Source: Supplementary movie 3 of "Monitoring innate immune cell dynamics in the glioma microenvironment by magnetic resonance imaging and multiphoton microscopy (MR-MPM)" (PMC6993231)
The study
The authors implant Gl261 glioma cells in the mouse brain, inject fluorescent iron oxide nanoparticles into the tail vein, and follow innate immune cells in and around the tumour by MRI and by multiphoton microscopy through a cranial window with a Teflon ring.

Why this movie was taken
It is a close-up in vivo view of labelled myeloid cells together with nanoparticles. By the methods, the mouse is a living, anaesthetised Cx3cr1-GFP+/- animal carrying non-fluorescent Gl261 cells. Green is GFP in myeloid cells (monocytes, macrophages, microglia); red is the nanoparticle CLIO-TAMRA. Single panel, both channels merged, two-photon excitation at 850 nm. A white arrow in the first frame points to the edge of one green structure. The white bar is a scale bar; its length is not given. The frame interval, total duration and time after nanoparticle injection are not stated, and no clock is printed. The file has 33 frames, of which about 12 are distinct.

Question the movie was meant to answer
How do the green cells behave over time, and how do they relate to the red nanoparticles around them?

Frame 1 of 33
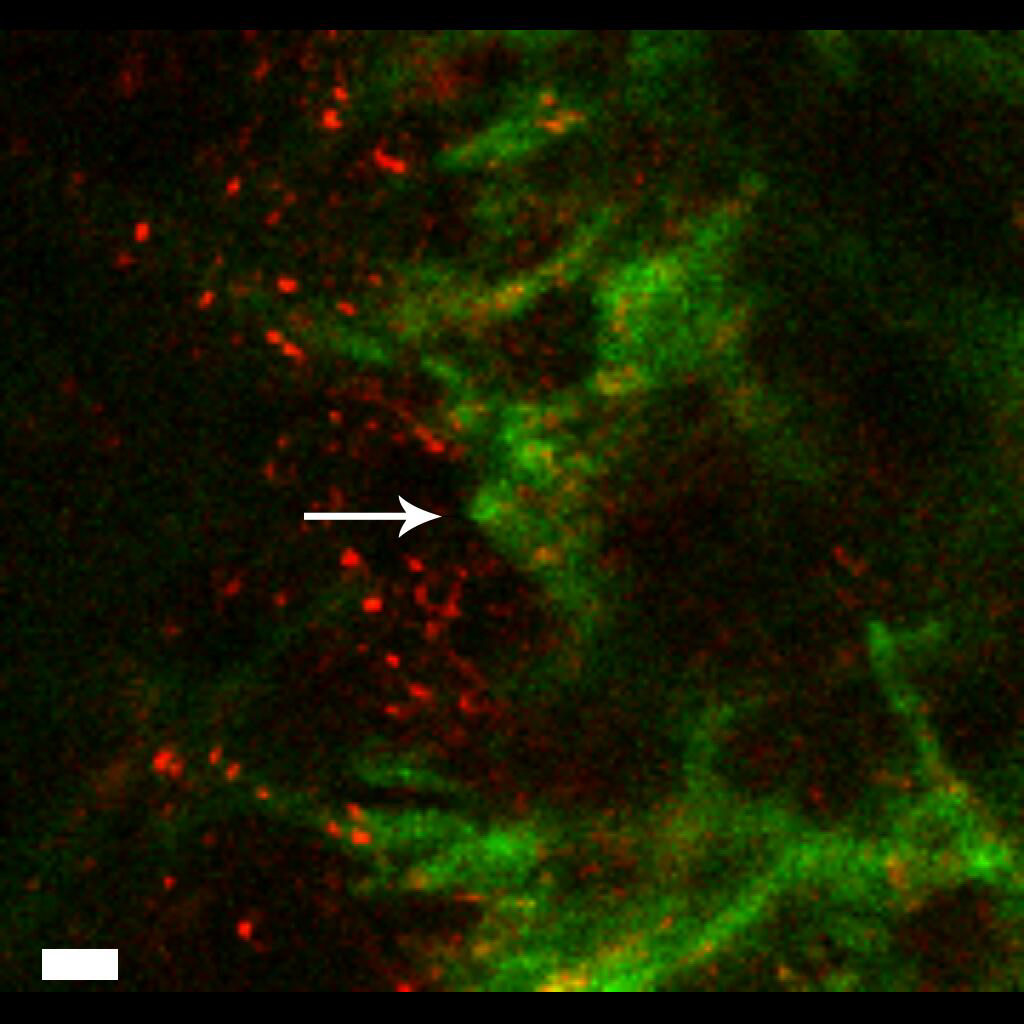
The scene is the glioma microenvironment in a living mouse, where innate immune cells share tissue with unlabelled Gl261 tumour cells. GFP driven from the Cx3cr1 locus marks microglia, monocytes and macrophages, but cannot by itself tell resident cells from recruited ones. These cells normally survey tissue by extending and retracting actin-driven processes, and they engulf debris and particles into endosomes and lysosomes. CLIO-TAMRA was given intravenously, so particles in the tissue must have crossed leaky tumour vessels or been carried in by cells. The movie asks whether the myeloid cells move, and whether they take the particles up.

At the start, the GFP-positive cells form thick, irregular bodies and broad, interlinked processes rather than the evenly spaced, finely branched microglia known from healthy brain, which suggests an activated or macrophage-like population. They surround GFP-negative gaps that probably hold tumour cells or vessels. CLIO-TAMRA is concentrated in discrete spots, many lying in GFP-negative territory beside the arrowed cell edge. Those could be extracellular clusters or vesicles in GFP-negative or dimly labelled cells. Weaker nanoparticle signal overlaps several GFP-positive bodies and processes, consistent with earlier uptake, although overlap in one optical plane cannot separate internalised particles from those on or just above the cell. Motility cannot yet be judged.

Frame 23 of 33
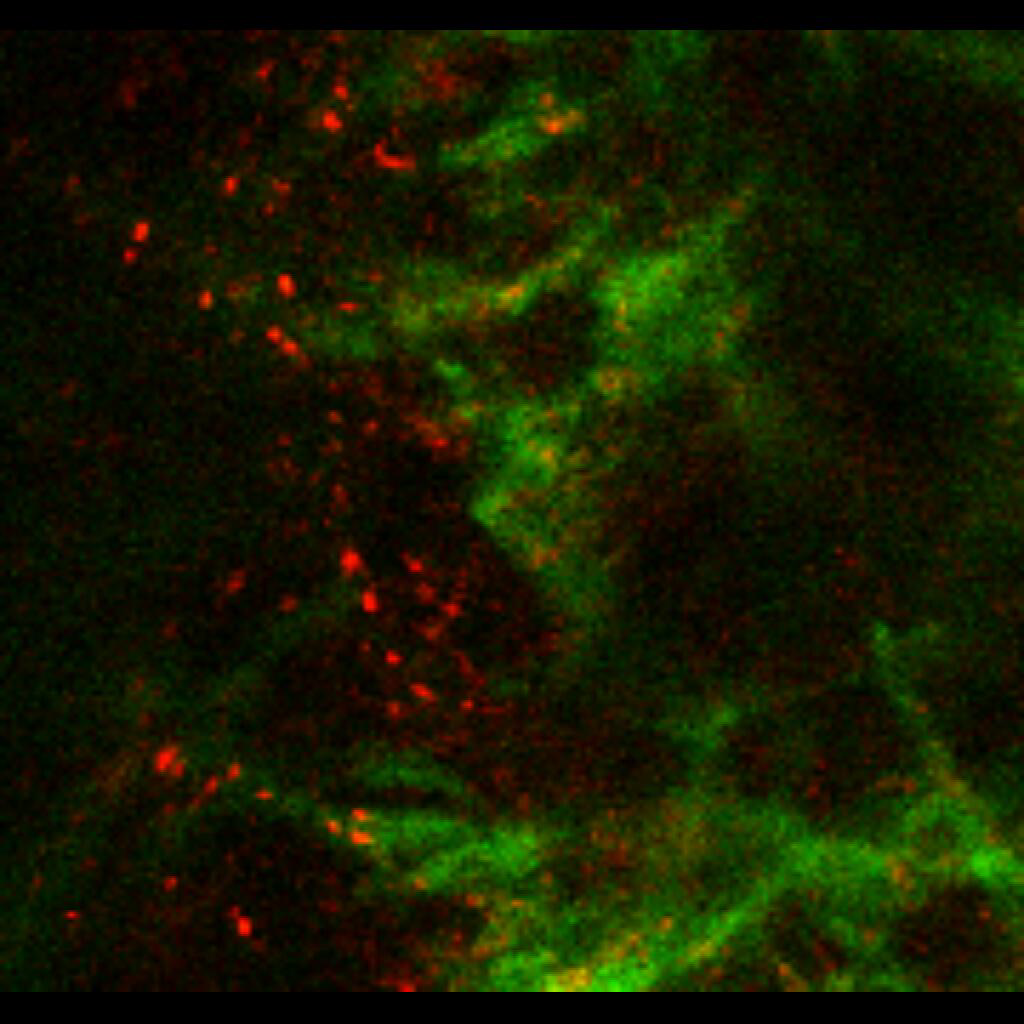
The GFP-positive myeloid cells are holding their ground: the arrowed edge, the large body above it and the network deeper in the field keep their positions and contacts, so no cell migrates and the arrowed edge neither advances into the particle-rich area nor retracts. Frames 1 to 22 are one held image, so this is a single step between two images rather than a long period of rest, and without a time scale it cannot be called true immobility. The arrowed cell's tip looks a little more angular and its trailing flank slightly broader, which could be slight cortical remodelling or a small focus shift.

Most CLIO-TAMRA spots also stay put. Freely diffusing nanoparticles would not persist as the same discrete spots, so these are probably clusters held in vesicles or trapped in matrix. A few change locally: the curved group below the arrowed edge breaks into separate dots, perhaps vesicles shifting inside a GFP-negative or dim cell. The signal overlapping GFP-positive bodies largely persists, consistent with retained earlier uptake, but no new engulfment is visible.

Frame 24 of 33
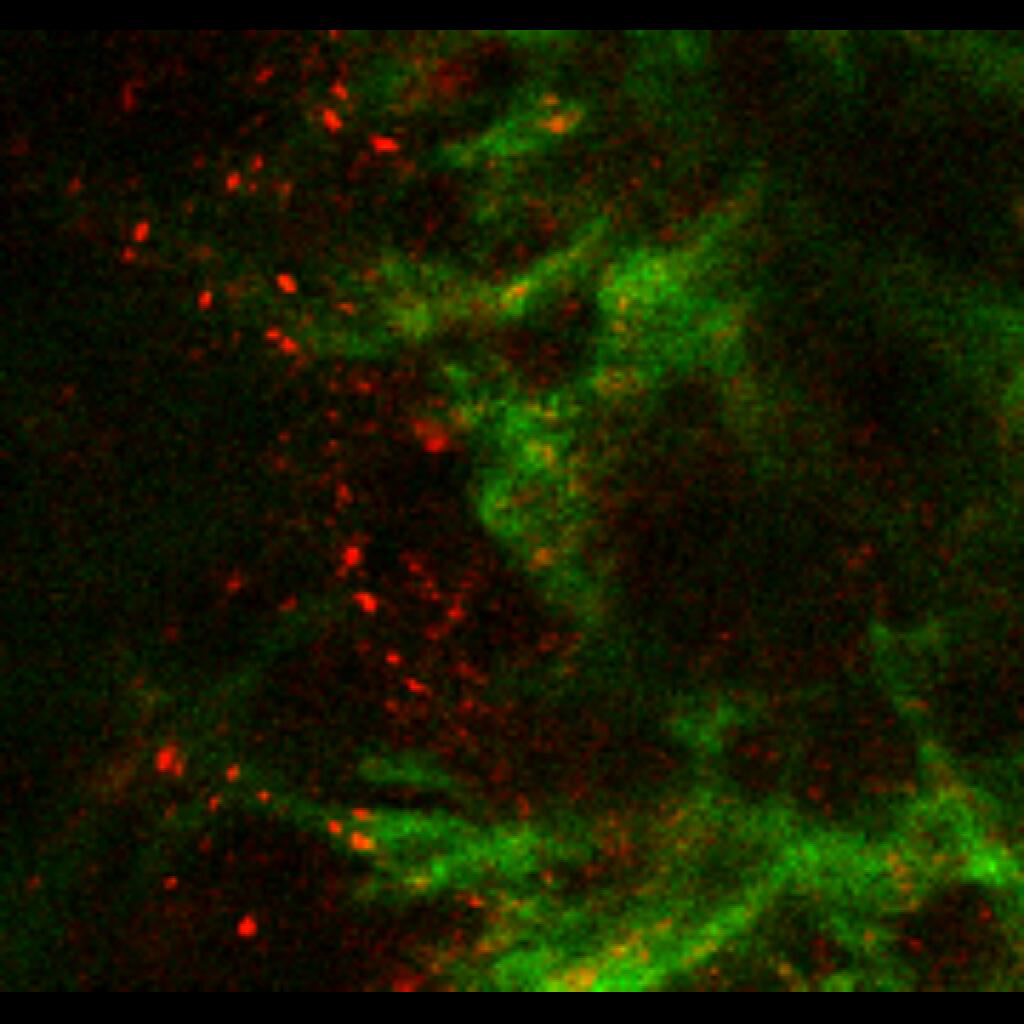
The arrowed myeloid cell is at most flexing its edge in place. Its pointed tip has become a blunt, rounded margin while its body, its neighbours and the gaps between them hold position. The angular shape noted earlier was therefore transient, not the start of a protrusion. Reversible actin remodelling at the cortex could do this, but so could a small shift in focus, since sharp and soft edges elsewhere also vary.

The CLIO-TAMRA clusters are less uniform. Beside this cell's upper flank, a faint smear is now a brighter, compact spot, still outside the GFP-positive border. A curved cluster near the uppermost process has become compact and its centre has shifted by about a fifth of the scale bar while its neighbours barely move, so whole-field drift does not explain it. Either the whole cluster travelled, perhaps as vesicles inside a GFP-negative or dim cell, or one of its lobes left the focal plane. The group below the arrowed edge looks dimmer and more scattered. Signal overlapping the GFP-positive bodies persists, and no spot visibly crosses into a cell.

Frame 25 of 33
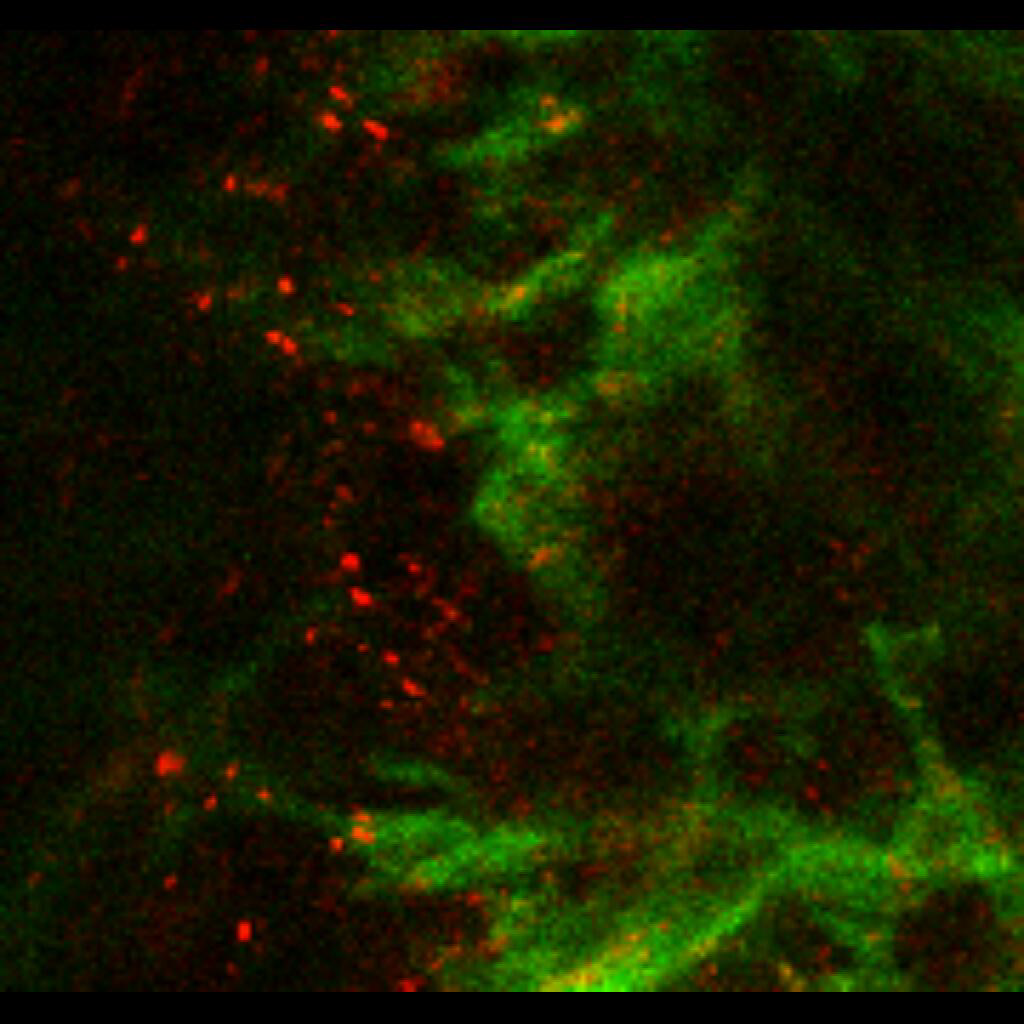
The myeloid network stays anchored, and the arrowed cell's margin is pointed again after looking rounded one frame ago, with its body and contacts unchanged. I would now weaken the earlier suggestion of flexing: a shape that alternates from frame to frame without net advance or retraction could equally be slight focus or tissue motion, so it is not evidence of directed remodelling. Just above the lower GFP-positive process, a dim finger-like branch is shorter, its free end drawing back by about a seventh of the scale bar. It may be retracting or dipping out of focus.

The CLIO-TAMRA cluster beside the arrowed cell's upper flank persists, now as an elongated, two-lobed patch still outside the GFP border. It may be several particle-loaded vesicles, or a matrix-held aggregate seen at a slightly different depth. Near the uppermost process, the compact cluster shifts a second time, by a similar amount in the same general direction, and now sits closer to neighbours that barely move. That favours local transport, perhaps as a vesicle within a GFP-negative or dim cell. Particle signal overlapping the GFP-positive cells largely persists, and no cluster visibly enters a cell, so retention still fits better than active uptake.

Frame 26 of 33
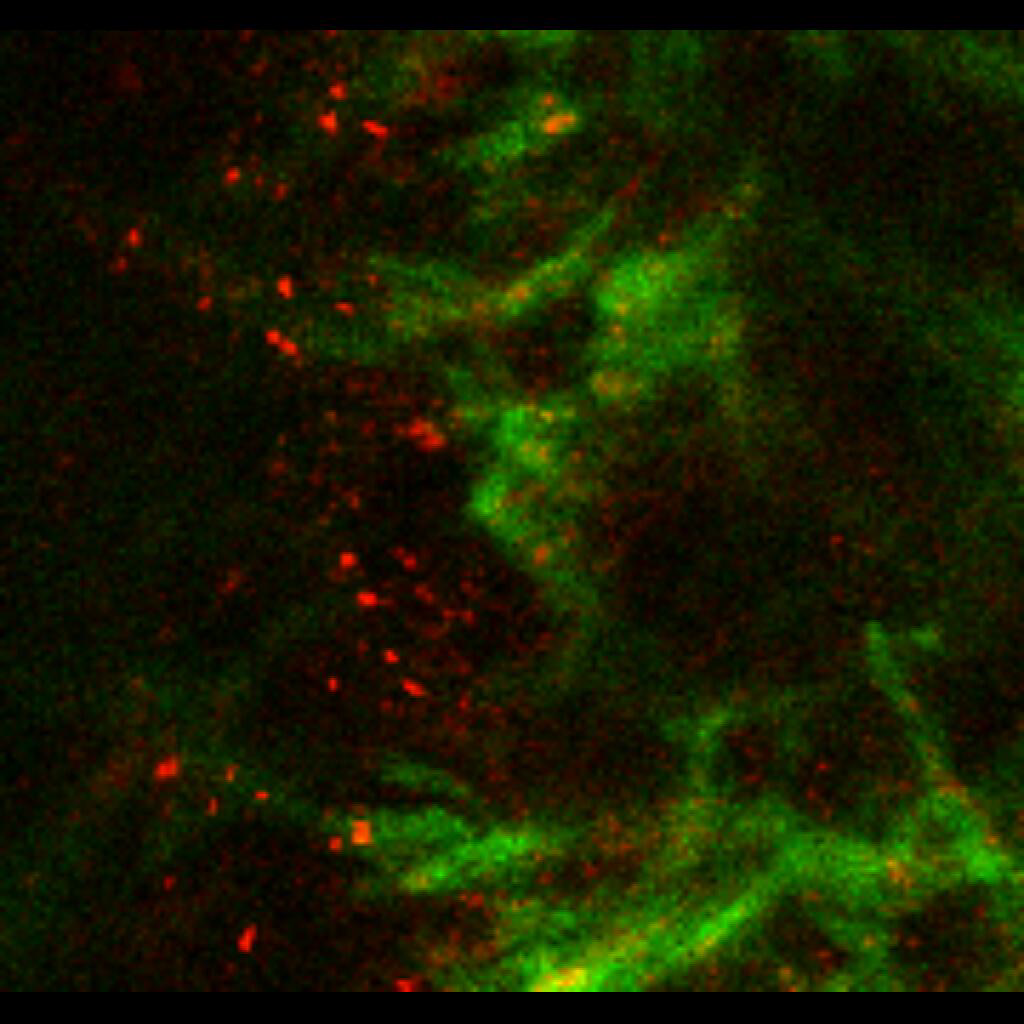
The myeloid cells still hold their positions and contacts, so the network stays anchored. The arrowed cell's margin remains pointed, and GFP at that point is somewhat brighter than one frame ago, though close to its level at the start. Its trailing end looks slightly narrower and more curved, with no real change in GFP there, which a slightly different optical plane could produce.

The dim finger-like branch above the lower GFP-positive process shortens again, by about as much as in the last interval. A second step in the same direction makes retraction more likely than flicker, although the branch is also fading and may partly be sinking out of the plane.

At the tip of the lower process, the two-lobed CLIO-TAMRA signal has become one compact spot without leaving the tip. Cargo vesicles clustering or fusing there would look like this, but so would two particles overlapping in depth. In the GFP-negative territory below the arrowed cell, one small spot disappears and another appears a short distance away, while brighter neighbours barely move. A single interval cannot tell one moving vesicle from two clusters crossing the focal plane. No particle is seen entering a GFP-positive cell, so retention remains the better-supported reading.

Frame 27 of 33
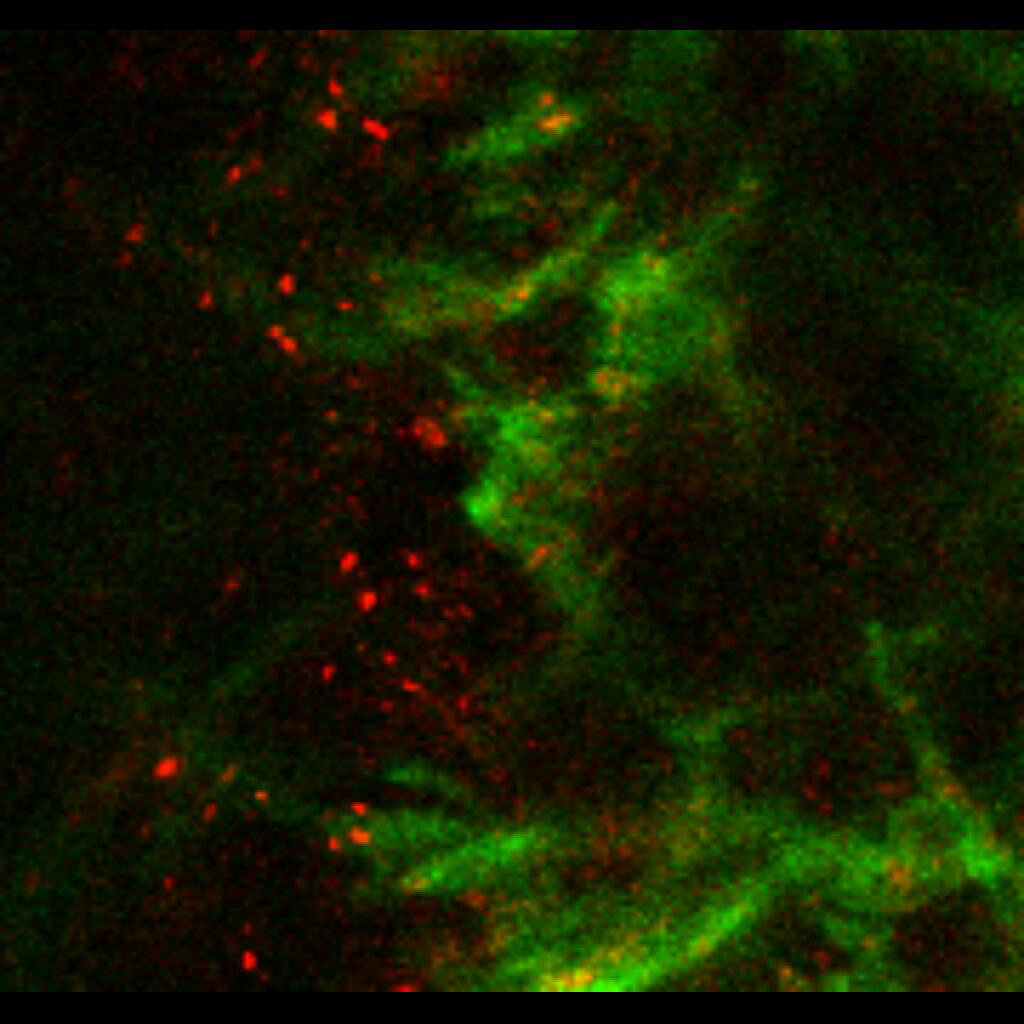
The myeloid cells remain anchored, but the arrowed cell's edge is becoming more active. GFP is concentrating at its point, which now sits slightly beyond its starting position, by about a tenth of the scale bar. This could be cytoplasm filling a cortical bulge, or a thicker part of the edge entering the plane. The trailing end has faded back to a diffuse flank, which favours a change in optical plane there over a tail that was extended and then withdrawn. The shortened finger above the lower process has paused.

At the tip of the lower GFP-positive process, the compact CLIO-TAMRA spot is now two, one still on the tip and the other just beyond its upper border. This weakens the earlier idea of vesicle fusion, because fused cargo would not be expected to separate so readily. Two neighbouring clusters that briefly overlapped fit better, though one may have shifted locally. The separation is not evidence of release or uptake, since the dim cell border is uncertain.

The particle spot within the arrowed cell's trailing part persists but looks elongated, consistent with retained cargo. Mean nanoparticle-channel signal drops by about a tenth, inside and outside cells alike, so general dimming is not loss of particles. Most clusters in the GFP-negative territory jitter without travelling together, so they still appear confined.

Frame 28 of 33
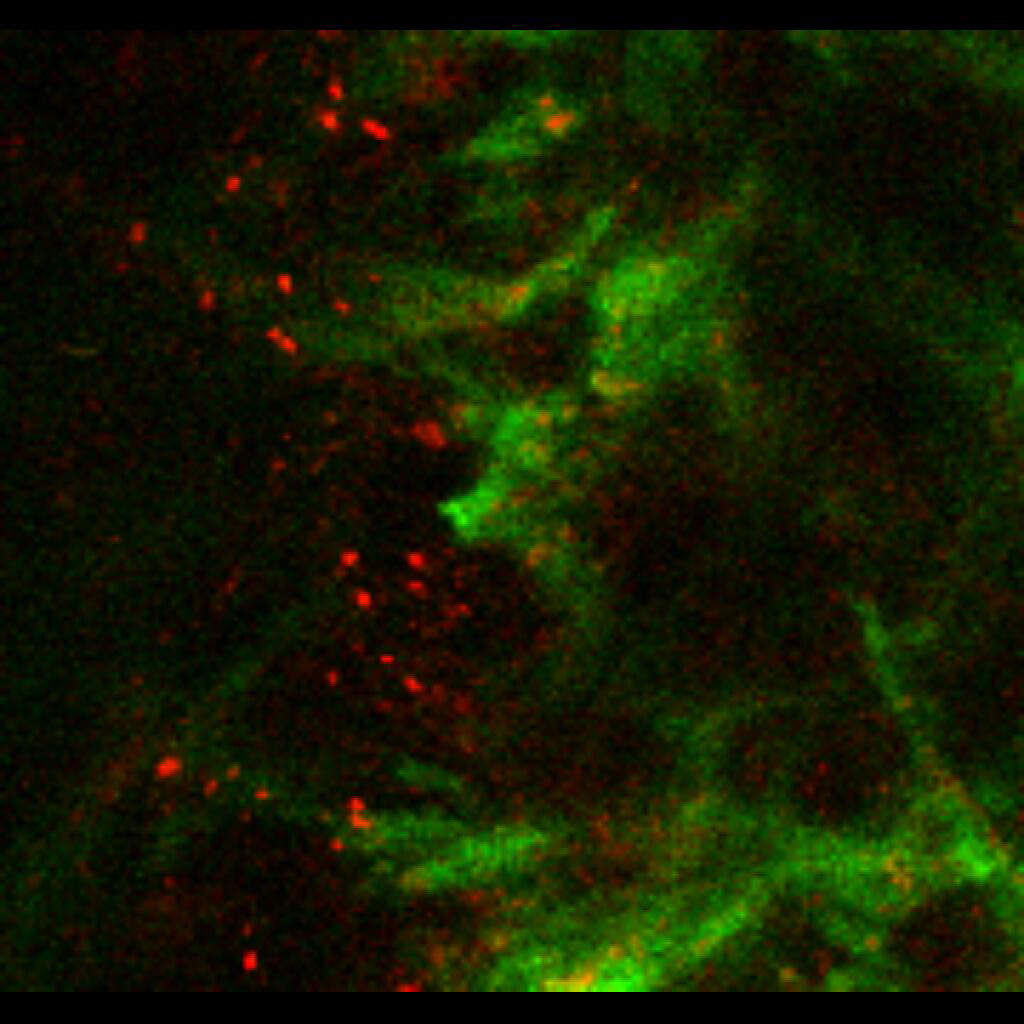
The arrowed myeloid cell now appears to push its leading edge into the GFP-negative territory. Its bright tip reaches about 0.3 of the scale bar further out and ends in a blunt, slightly forked margin, while its body, the particle spot in its trailing part and the nearest CLIO-TAMRA clusters barely move, so tissue drift does not explain it. This is larger than the earlier flicker and continues the brightening of its point one frame ago. Local actin assembly probably drives it, although a tilted process entering the focal plane could look similar, and one interval cannot show that it will last.

The slender process deeper in the network also grows past its side branch, by about 0.4 of the scale bar, as a surveying process might. The dim finger above the lower process moves the other way, shortening again, so different processes of the network extend and withdraw at the same time. Neither advancing tip touches a bright cluster, so this is not evidence of capture.

At the lower process tip, the two separated particle spots nearly touch again, supporting neighbouring clusters that jostle or overlap rather than fused cargo.

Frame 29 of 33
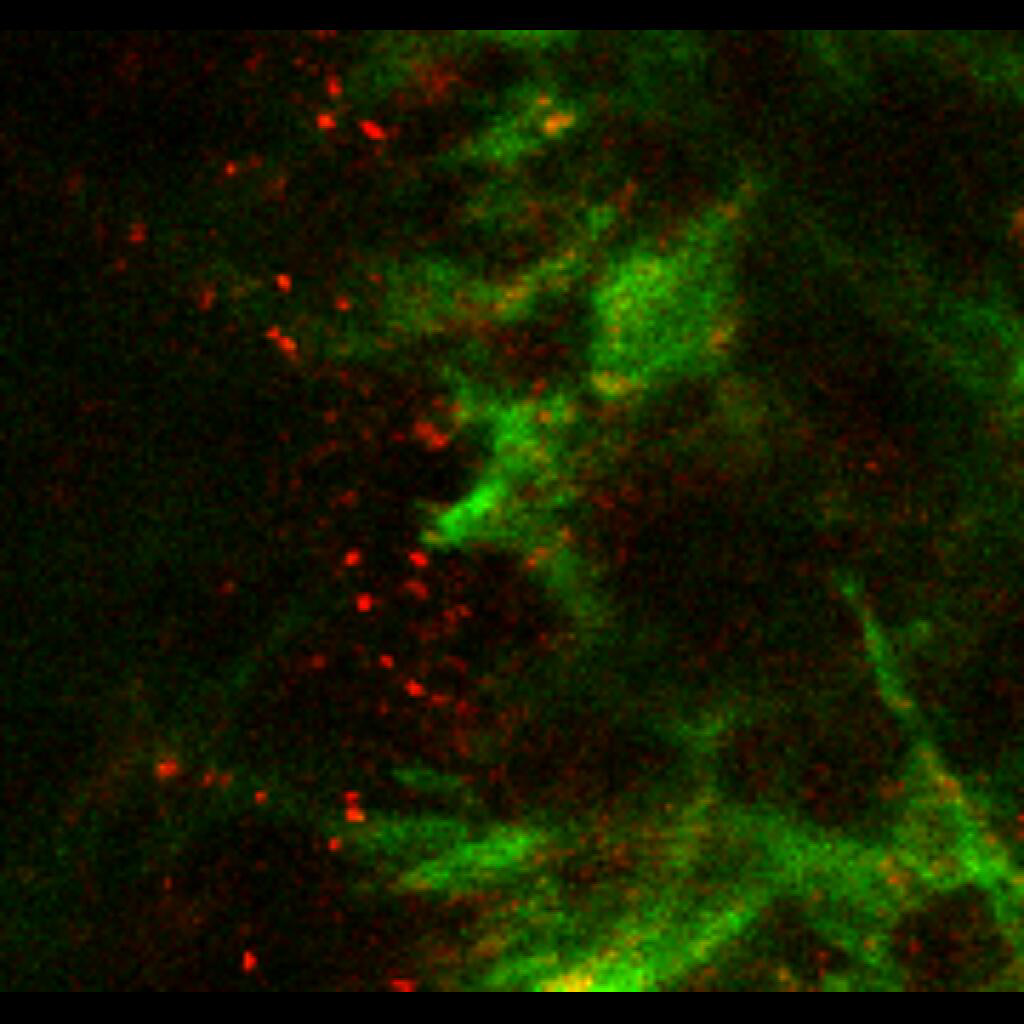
The arrowed myeloid cell is extending its leading edge for a second interval, which makes a true protrusion more likely than flicker. Its bright tip has lengthened and forked: a stout lower point swings toward the nearest bright CLIO-TAMRA cluster and a faint prong reaches out above it. That cluster, the particle signal in the cell's trailing part and the cell's contacts barely move. Actin polymerisation at the tip with the body anchored would produce this, as in a surveying process.

The lower point stops just short of the bright cluster, so that cluster is not captured. A smaller, discrete particle spot now overlaps the point's very end, where no comparable spot lay one frame ago. The cell may be touching a small cluster there, or the two may only overlap in depth; one frame cannot show uptake, and two intervals cannot show that the cell is steering toward particles.

The slender process deeper in the network also reaches further from its base for a second time, so more than one myeloid process is probably active. A process beside the large body has faded while the body itself has brightened, however, so a change in focal depth may contribute.

